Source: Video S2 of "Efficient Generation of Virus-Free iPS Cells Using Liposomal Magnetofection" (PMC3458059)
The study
The authors deliver plasmids encoding Oct4, Klf4, Sox2 and c-Myc into mouse embryonic fibroblasts from CDF1 mice, using liposomes combined with magnetic nanoparticles and a magnetic plate. They then test the resulting cell lines, including how they differentiate in culture.

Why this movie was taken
It belongs to the cardiac differentiation test. It shows a cell mass from the line 1LMF-h-iPS 2 (one magnetofection cycle, half plasmid dose); Video S1 is the counterpart for line 1LMF-h-iPS 1. By the stated protocol, day 4 embryoid bodies were moved to EBM-2 medium for four days, then plated on gelatin-coated dishes and kept in EBM-2 for 12 days. Single panel, apparently transmitted light; no fluorescent marker or stain is mentioned for the movie. No clock or scale bar is visible, and the frame interval, exact culture day and magnification are not stated. About half of the 471 frames are repeats.

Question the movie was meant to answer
Do cells in this culture show any movement after the cardiac differentiation protocol, and if so, where and with what pattern over time?

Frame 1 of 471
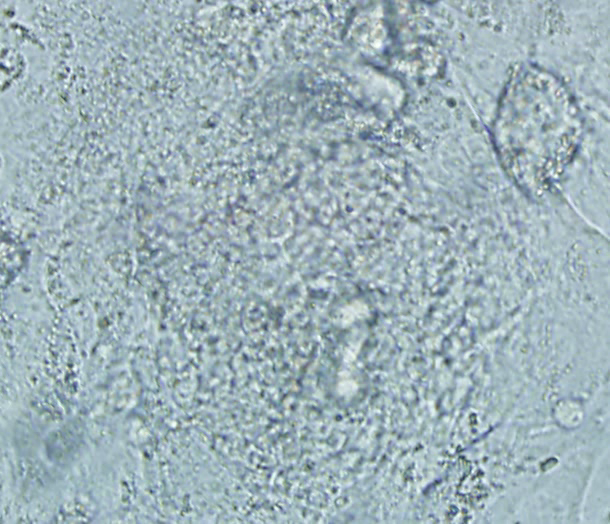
The system is an embryoid body outgrowth: reprogrammed fibroblasts, returned to a pluripotent state, have been aggregated, plated on gelatin and allowed to differentiate. Here the outgrowth forms a broad, granular mass, probably several cells deep since individual borders are hard to follow. It thins at its margin into flat, spread cells, and beside it sits a large, granule-filled body with thin, taut processes running past it and from its tip, perhaps a rounded-up cell or small cluster held by its neighbours.

In other pluripotent cultures, such outgrowths mix many lineages, and some patches become cardiomyocytes. Immature cardiomyocytes depolarise spontaneously; calcium enters, triggers more release from internal stores, and lets myosin pull on actin in the sarcomeres. Gap junctions pass the excitation on, so a coupled patch shortens together and drags passive neighbours with it. The movie therefore tests for function: rhythmic shortening that returns to the same rest position would point to cardiac-like contraction, whereas slow, one-way displacement would suggest migration, and a shift of the whole field would suggest drift.

For now the mass is attached and spread. With contrast from transmitted light alone, neither cell identity nor beating can be read from this single frame, and sarcomeres are not resolved.

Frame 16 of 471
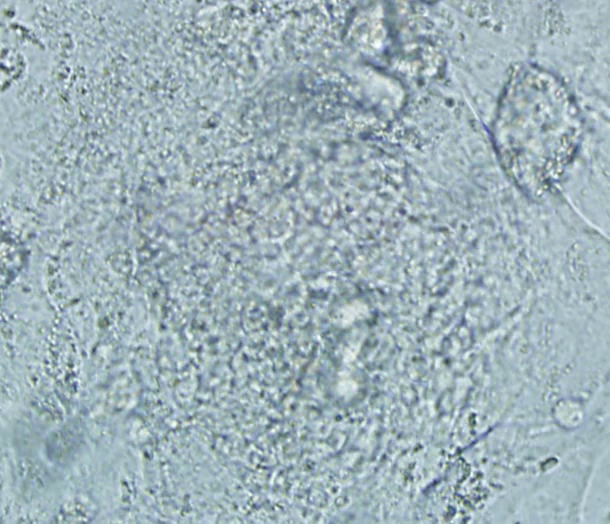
The outgrowth twitches once and relaxes, the first sign of contractile activity in this culture. Between frames 9 and 11 the whole thick mass draws inward: tissue on every side moves toward a point beside the upper clear space, and the granular cluster on the mass's edge is pulled in along with its thin, dark process. By frame 13 about four fifths of the pull has reversed, and by frame 16 only a trace of it remains.

Motion that converges from all sides argues against stage drift, and the prompt return argues against migration. The clear spaces hardly move because they lie near the point of convergence. The large granule-filled body is tugged toward the mass a little under half as far as the dark process, so it is mechanically tied to the contracting tissue, while the round cell beyond the cluster shifts only slightly. Probably many coupled cells fired together, with calcium-triggered actomyosin shortening pulling on the attached margin, and elastic recoil restoring its shape as calcium was cleared. Cardiomyocytes would fit, but smooth or skeletal muscle-like cells could also twitch, and one event does not establish a rhythm.

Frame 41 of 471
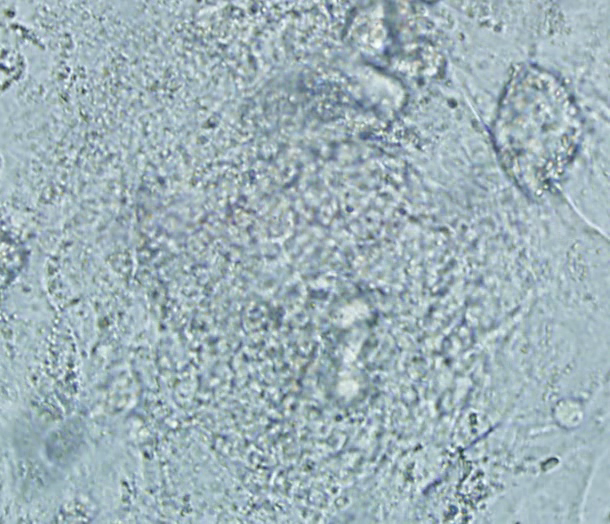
The outgrowth rests through this interval. The flank beside the clear spaces and the granular cluster with its dark process, which were pulled inward during the twitch, hold essentially the same relaxed positions from frame 16 to 41, with no second shortening evident. A very brief, weak twitch could still have been missed.

Holding that position strengthens the case that the earlier movement was a reversible contraction, not the start of migration or a lasting retraction. The quiet period is already several times longer than the twitch, so if the patch is beating, it beats slowly or irregularly.

In immature cardiomyocytes, such a pause follows calcium's return to internal stores and its export across the membrane; crossbridges stay largely inactive until the membrane drifts back to threshold. That may be happening here, but calcium and voltage are not visible. An isolated twitch, or a pacemaker that fires only intermittently, remains equally possible until another contraction sets an interval.

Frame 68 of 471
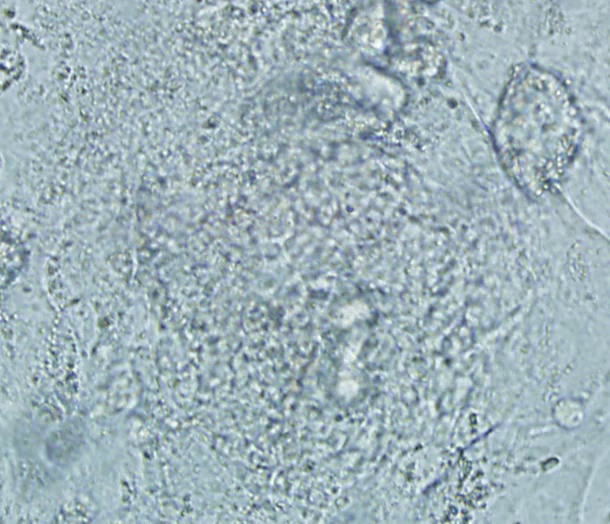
The outgrowth contracts a second time, now giving a first interval between beats. The tissue is at rest at frame 45. By frame 50 the mass has again drawn inward, with its cell texture shifted and the granular cluster and its dark process pulled toward it; by frame 55 nearly all of the pull has reversed, and the tissue stays relaxed through frame 68. The large granule-filled body is pulled toward the mass and released with it, over a shorter distance than the process.

The same mass converging in the same way and returning to the same rest position weakens the isolated-twitch explanation and favours repeated activation of a stable, probably electrically coupled group of cells. Early in this beat the tissue on all sides had covered about the same fraction of its path, so no wave of shortening across the mass could be made out. The gap is about 38 frames, with a contraction taking only a small part of it. In immature cardiomyocytes, slow diastolic depolarisation could set such a pause before calcium release re-engages myosin. One interval cannot show regularity, however, and other spontaneously active muscle-like cells remain possible.

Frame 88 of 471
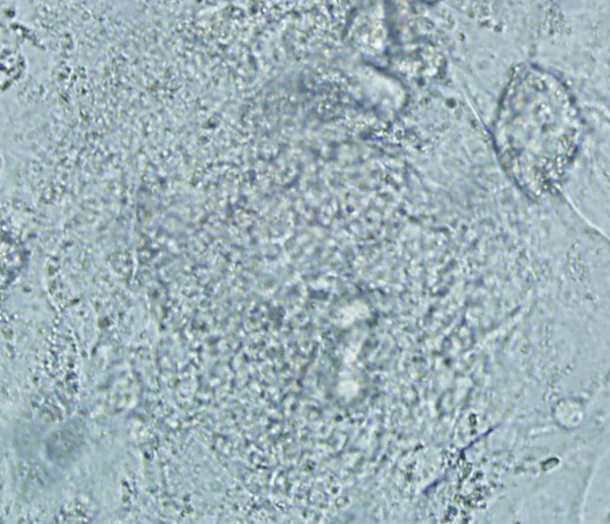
The outgrowth contracts a third time, about 34 frames after the second beat. The tissue rests from frame 68 to 81. At frames 82 to 84 the mass is drawn inward, with the granular cluster and its dark process pulled toward it and the large granule-filled body tugged a little; by frame 85 about nine tenths of the pull has reversed, and the small offset still present at frame 88 is the tail of this relaxation.

The two intervals, about 38 and 34 frames, are similar, which favours regular automaticity over an occasional twitch. The pull looks smaller than before, but the picture changes only once every three frames, so the peak of so short a beat could fall between pictures. In immature cardiomyocytes, membrane currents and calcium release from internal stores together bring the cell back to threshold; in mouse stem cell-derived cardiomyocytes, spontaneous beating depends on L-type calcium channels and sodium-calcium exchange (PMC6042741). Neither can be seen here. Steady pacing predicts the next beat between about frames 117 and 122.

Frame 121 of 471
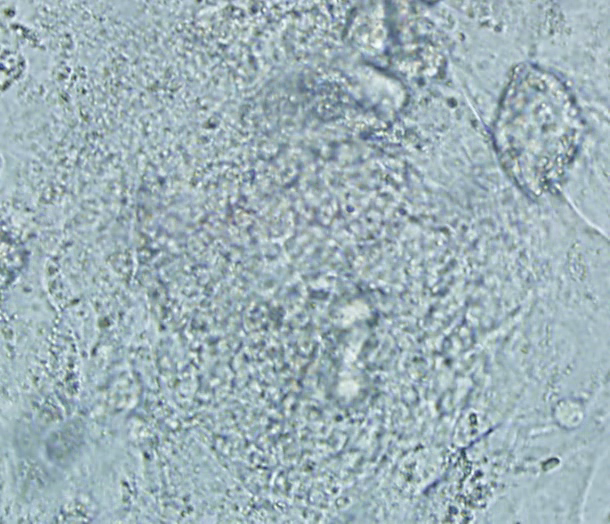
The mass finishes relaxing from its third beat and then rests. The last few per cent of the pull fades over the first frames after 88, and from about frame 95 to 121 the tissue around the clear spaces keeps its relaxed texture and the granular cluster and its dark process stay in place. No contraction occurs between frames 88 and 121.

About 38 frames have passed since the third beat, equal to the first interval and slightly longer than the second. A steady pacemaker should therefore be close to firing, but the beat cannot yet be called late: two intervals of 38 and 34 frames leave room for a few frames of variation. Nothing here suggests skipped beats. Membrane potential is probably drifting toward threshold while myosin stays largely disengaged, though neither is visible. Unchanged resting positions still argue against migration or sustained contracture.

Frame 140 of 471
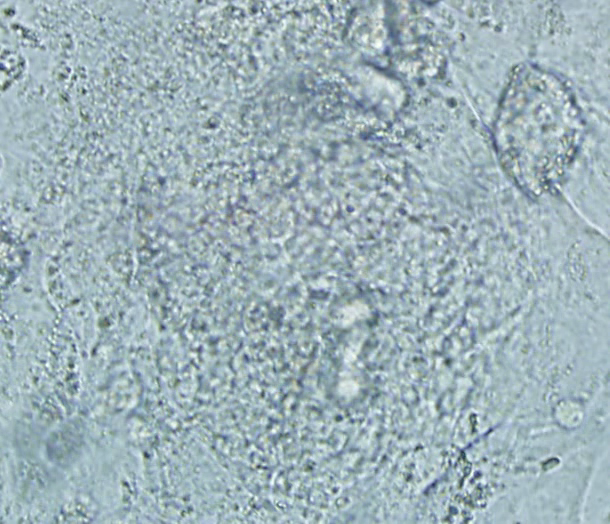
The outgrowth contracts a fourth time. Tissue at rest at frame 121 is shortened by frame 124: the mass draws inward, and the granular cluster with its dark process is pulled toward it. By frame 127 more than nine tenths of the pull has reversed, and the tissue rests through frame 140, so most of the twitch fits within about six frames. The large granule-filled body again moves part of the way toward the mass and back.

This beat follows the third by about 42 frames, so the intervals so far are roughly 38, 34 and 42. That is a fairly regular rhythm with some beat-to-beat variation, as known from other stem cell-derived cardiomyocytes (PMC6773847), and it argues against intermittent firing. The same mass recoiling to the same rest position suggests a stable, probably coupled group whose calcium-driven shortening is cleared quickly. A rhythm of this kind predicts another beat between about frames 159 and 167. Cardiomyocytes fit, but motion alone cannot identify them.

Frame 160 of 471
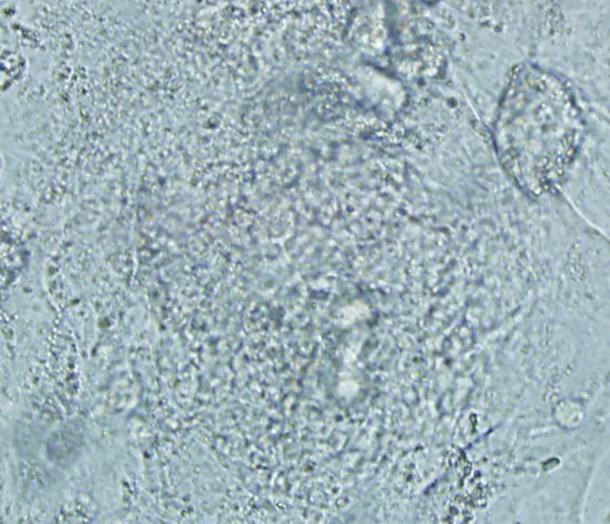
The mass stays relaxed from frame 140 to 160. The tissue around the clear spaces keeps its resting texture, and the granular cluster with its dark process stays in place, as do the taut processes beside the large granule-filled body. No part of the outgrowth shortens in this interval.

About 35 frames have passed since the fourth beat. That already matches the shortest interval, 34 frames, but is still less than the other two, 38 and 42, so the pause neither confirms nor refutes a regular rhythm. Shortening by about frame 167 would support it; a longer wait would mean the pace has slowed or become uneven. In immature cardiomyocytes, the membrane would now be nearing threshold, but that remains a guess here.

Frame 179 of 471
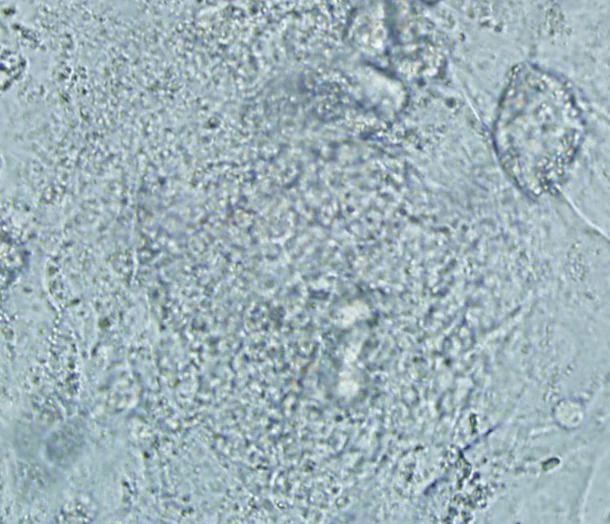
The mass contracts a fifth time, later than steady pacing predicted. The tissue is relaxed through frame 168; at frame 169 the inward pull has just begun, at about a seventh of its full size. By frame 173 the shortening is full, with the granular cluster and its dark process drawn toward the mass and the large granule-filled body pulled partway after them. By frame 176 most of the pull has reversed, and by frame 179 the tissue is almost back at rest.

This beat follows the fourth by about 48 frames, so the intervals are now 38, 34, 42 and 48. The last two have each been longer than the one before, which could be the start of slowing or simply variation. The size of the pull and its recoil remain similar, so what varies is probably when the cells are triggered, not their contractile machinery. When shortening had just begun, all sides of the mass had moved by a similar fraction, so the cells fire nearly together or too fast for this frame spacing to separate them. In immature cardiomyocytes, fluctuating pacemaker currents or calcium release could change the timing; neither is visible here.

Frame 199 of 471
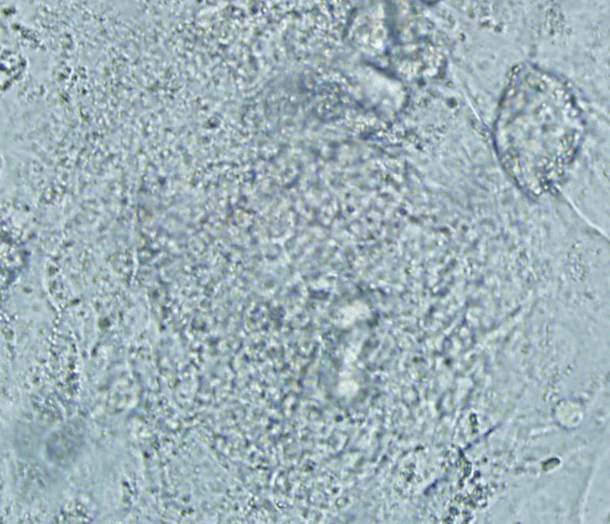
The mass rests throughout this interval. From frame 179 to 199 the last few per cent of the fifth beat's pull fades slowly, the tissue around the clear spaces keeps its relaxed texture, and the granular cluster and its dark process settle back to their resting place. The tissue is therefore not creeping inward from beat to beat.

The mass also shows no smaller second twitch soon after the fifth. In other cardiomyocytes, calcium-overloaded stores can leak and cause such aftercontractions; their absence gives no support to that explanation for the uneven pacing. A slow or unstable trigger remains the likelier guess, with myosin staying largely disengaged until the next calcium rise.

About 26 frames have passed since the fifth contraction, still less than the shortest interval of about 34. This pause therefore does not yet count for or against slowing; a beat between about frames 214 and 221 would match the last two intervals.

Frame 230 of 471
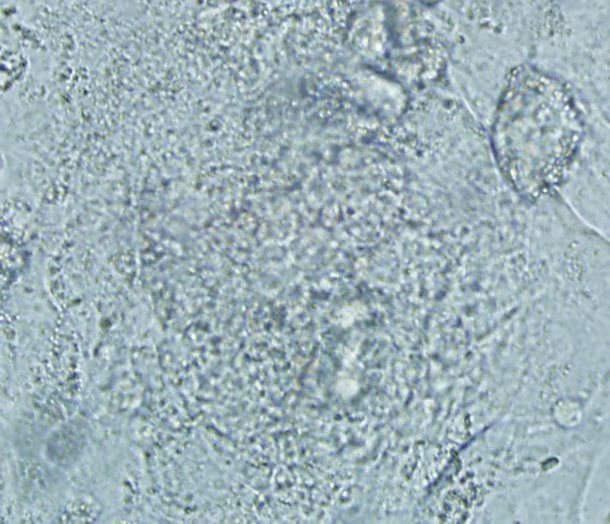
The mass shortens a sixth time after a long rest. From frame 199 to 225 the tissue keeps its relaxed texture. The pull begins at about frame 226, and by frame 230 it is full: tissue from the far flank, from the region above toward the upper clear spaces and from the edge with the granular cluster all moves toward a point beside the paired clear spaces, and the dark process is drawn straighter. The central mass is compressed while the thin margin around it is slightly stretched, so the contracting cells probably fill most of the mass and drag passive neighbours with them. The large granule-filled body moves toward the mass too, a little under half as far as the process. Relaxation is not yet visible.

This beat follows the fifth by about 57 frames, later than the 214 to 221 window I suggested. The intervals are now 38, 34, 42, 48 and 57, so the trigger appears to be slowing instead of firing at random. In immature cardiomyocytes, slower drift to threshold could do this, but a few intervals give only moderate support.

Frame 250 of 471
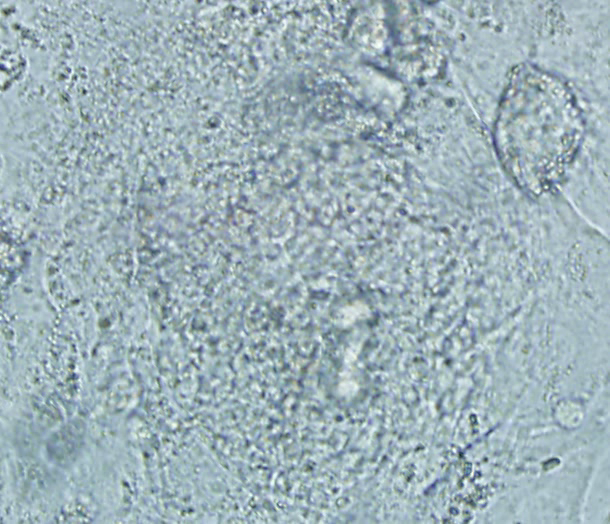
The mass relaxes from its sixth contraction, completing a beat that had been seen only in its shortened phase. The tissue is still shortened at frame 230. By frame 233 more than four fifths of the pull has gone: the granular cluster has moved back outward along its dark process, and the lower clear space is continuous again. A few per cent of the pull lingers and fades over the next ten frames or so, and the mass rests through 250.

The tissue near the upper clear spaces and the opposite flank settle over the same few frames. That ties their shift to this beat, but does not tell whether all of those cells fired or some were passively pulled. Such quick release fits rapid calcium removal and crossbridge detachment, probably helped by elastic recoil, and suggests that the longer pause before this beat did not come with impaired relaxation.

Twenty quiet frames is shorter than any interval so far, so this pause says nothing yet about rhythm. A beat near 278 to 287 would fit the recent slower pacing, and one near 270 the earlier intervals.

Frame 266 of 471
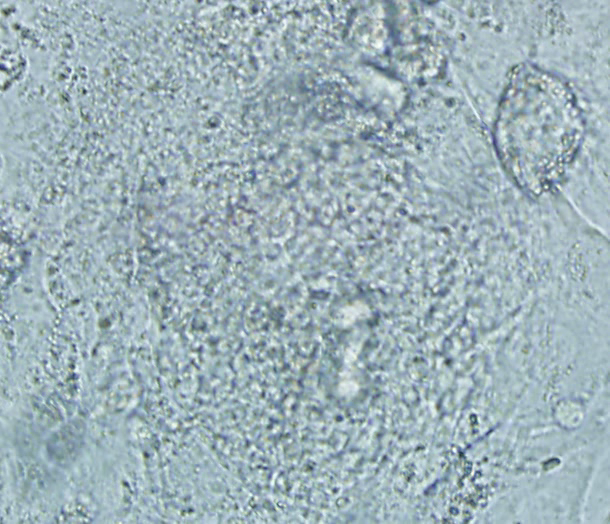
The mass stays relaxed from frame 250 to 266. The tissue around the clear spaces keeps its resting texture, the lower clear space stays continuous, and the granular cluster and its dark process hold the positions they recoiled to after the sixth beat. The thinner, spread cells on the opposite side of the mass are equally still, so there is no sign of a second group of cells contracting on its own schedule while this mass rests.

About 36 frames have now passed since the sixth contraction. That is already longer than the shortest interval, 34 frames, but well short of the last two, 48 and 57. The pause therefore does not yet test whether the beat is slowing; a beat by about 270 would argue against it. Myosin is probably still largely disengaged while the trigger cells recover toward threshold, but neither calcium nor voltage can be seen here.

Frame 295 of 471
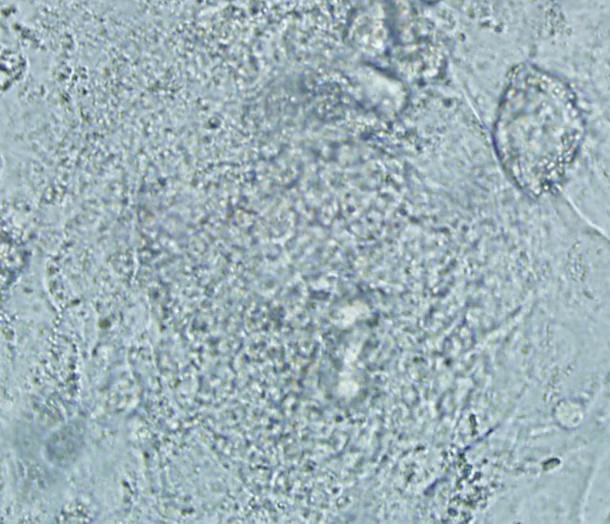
The mass contracts a seventh time, again as a brief pull and release after a long rest. The tissue stays relaxed through frame 285, and a slight pull begins at 286. By 290 the shortening is full: tissue on all sides has moved inward, and the granular cluster is drawn in along its straightened dark process. By 293 about four fifths of the displacement has recovered, and by 295 only a trace is left. The large granule-filled body follows the pull partway and returns.

This beat follows the sixth by about 60 frames, so the intervals are roughly 38, 34, 42, 48, 57 and 60. That steady lengthening favours gradual slowing over random firing. Because recoil remains quick and the pull is as large as before, the trigger is probably what is slowing, perhaps through slower pacemaker depolarisation or calcium cycling as conditions change during filming. Repeated, reversible beating strengthens the cardiac-like reading, but without sarcomeres or markers other spontaneously contracting muscle remains possible.

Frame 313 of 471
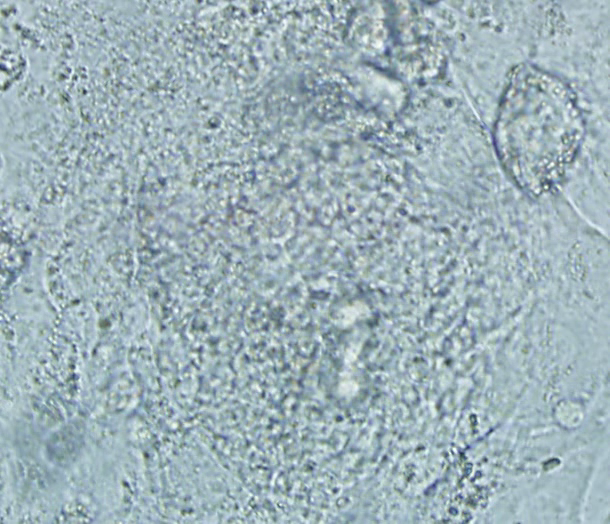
The mass finishes relaxing from its seventh contraction and then rests. After frame 295 only a few per cent of the pull is left, and it fades slowly, to about half that by 313. The granular cluster and the tissue around the clear spaces settle with it, and the large granule-filled body keeps its place.

Relaxation therefore seems to have a fast part, which removes more than nine tenths of the shortening within about six frames, and a slow tail that takes tens of frames. The tail could be viscoelastic tissue easing back after a tug or calcium falling slowly to its resting level; motion cannot tell these apart. Earlier beats faded to the same rest position before the next one began, so no contracture is building up. That again points to the trigger, rather than the contractile machinery, as the source of the lengthening intervals, although neither calcium nor voltage is visible.

Only about 23 frames have passed since that contraction, too few to test the slowing. A beat near 350 or later would support it; one near 330 would return to the earlier pace and favour irregular firing.

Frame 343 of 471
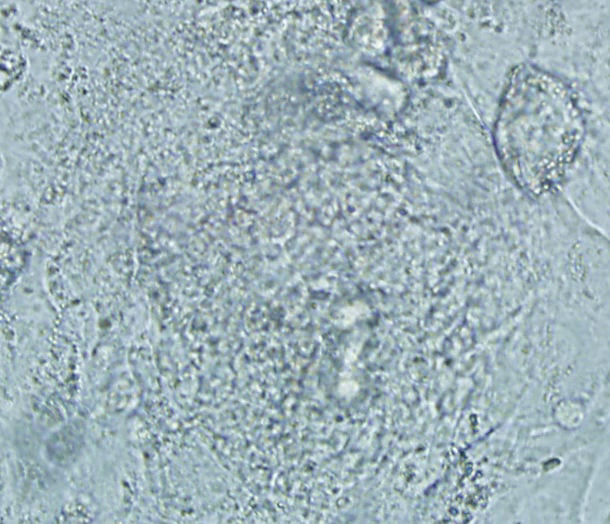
The mass stays at rest throughout this interval, and no beat near frame 330 marks a return to the earlier pace. From frame 313 to 343 the tissue around the clear spaces keeps its relaxed texture, and the granular cluster and its dark process hold their resting positions as the last trace of the seventh pull fades. The thinner margin on the opposite side of the mass is equally still, so the quiet mass is not being replaced by a second beating group.

About 53 frames have now passed since the seventh contraction, longer than any of the first four intervals and close to the last two, 57 and 60. This rules out a return to 40-frame pacing and fits a trigger that remains slow, probably because its cells take longer to regain threshold. It does not yet show further slowing: a beat near 350 would match the last interval, and only one clearly later would extend the trend.

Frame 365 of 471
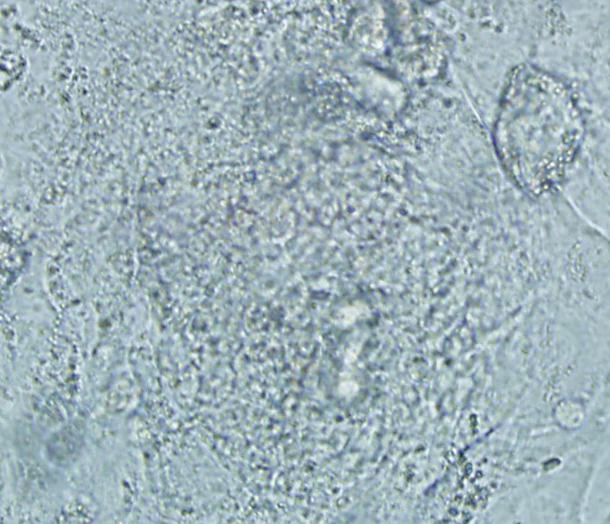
The mass contracts an eighth time, close to when its recent pace predicted. The tissue is at rest at frame 343. By 347 it is fully drawn inward, with the granular cluster pulled in along its dark process. At 350 only about half of that pull has reversed, and by 353 nine tenths has; from 356 to 365 the last trace fades. At frame 350 the flank farthest from the granule-filled body has recovered more than the region above and the side near that body, so the mass does not let go everywhere at once.

This beat follows the seventh by about 58 frames, so the intervals are 38, 34, 42, 48, 57, 60 and 58. The slowing that ran over the middle of the series has levelled off, at least for now. Probably one pacemaking group reaches threshold at a low rate and triggers the same coupled cells. Seeing this relaxation halfway through may mean a slightly longer contraction or only a luckier moment of sampling. A cardiac-like rhythm gains support, but cell identity remains unproven. The recent pace predicts the next beat near frame 406.

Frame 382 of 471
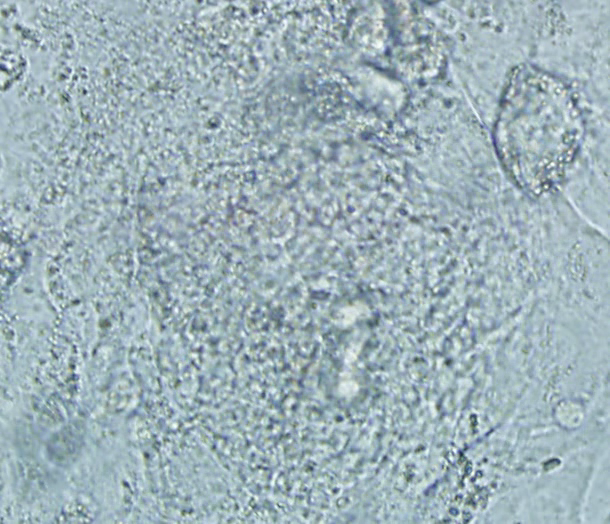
The mass rests throughout this interval. From frame 365 to 382 the tissue around the clear spaces keeps its relaxed texture, the lower clear space stays continuous, and the granular cluster and its dark process settle the last few per cent of the way to their resting positions after the eighth beat. No weaker twitch follows it.

About 34 frames have passed since the eighth contraction, no longer than the shortest interval so far, so this quiet neither supports nor weakens the recent pace of 57 to 60 frames. It fits a trigger still recovering toward threshold while myosin stays largely disengaged, but voltage and calcium remain unseen. A beat before about 390 would mean a return to the early pace of about 40 frames and count against lasting slowing; one near 406 would support a new, slower rhythm.

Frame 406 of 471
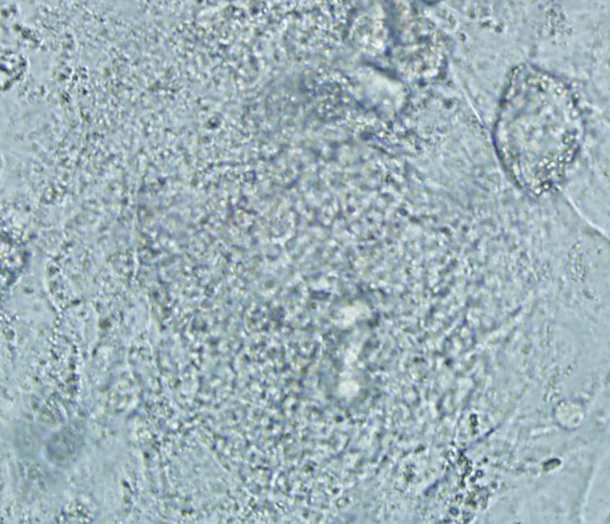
The mass stays relaxed throughout this interval, so an early beat before about 390, which would have marked a return to the first pace, does not occur. From frame 382 to 406 the tissue around the clear spaces keeps its resting texture, and the granular cluster and its dark process do not move toward the mass.

About 58 frames have now passed since the eighth contraction, matching the last three intervals of 57 to 60. The trigger therefore remains slow. The beat expected near 406 has not begun, but a few frames either way would still fit the recent pace. Pacemaking cells are probably close to threshold: shortening by about 410 would support a new steady rhythm, while a clearly longer wait would mean renewed slowing or a skipped beat.

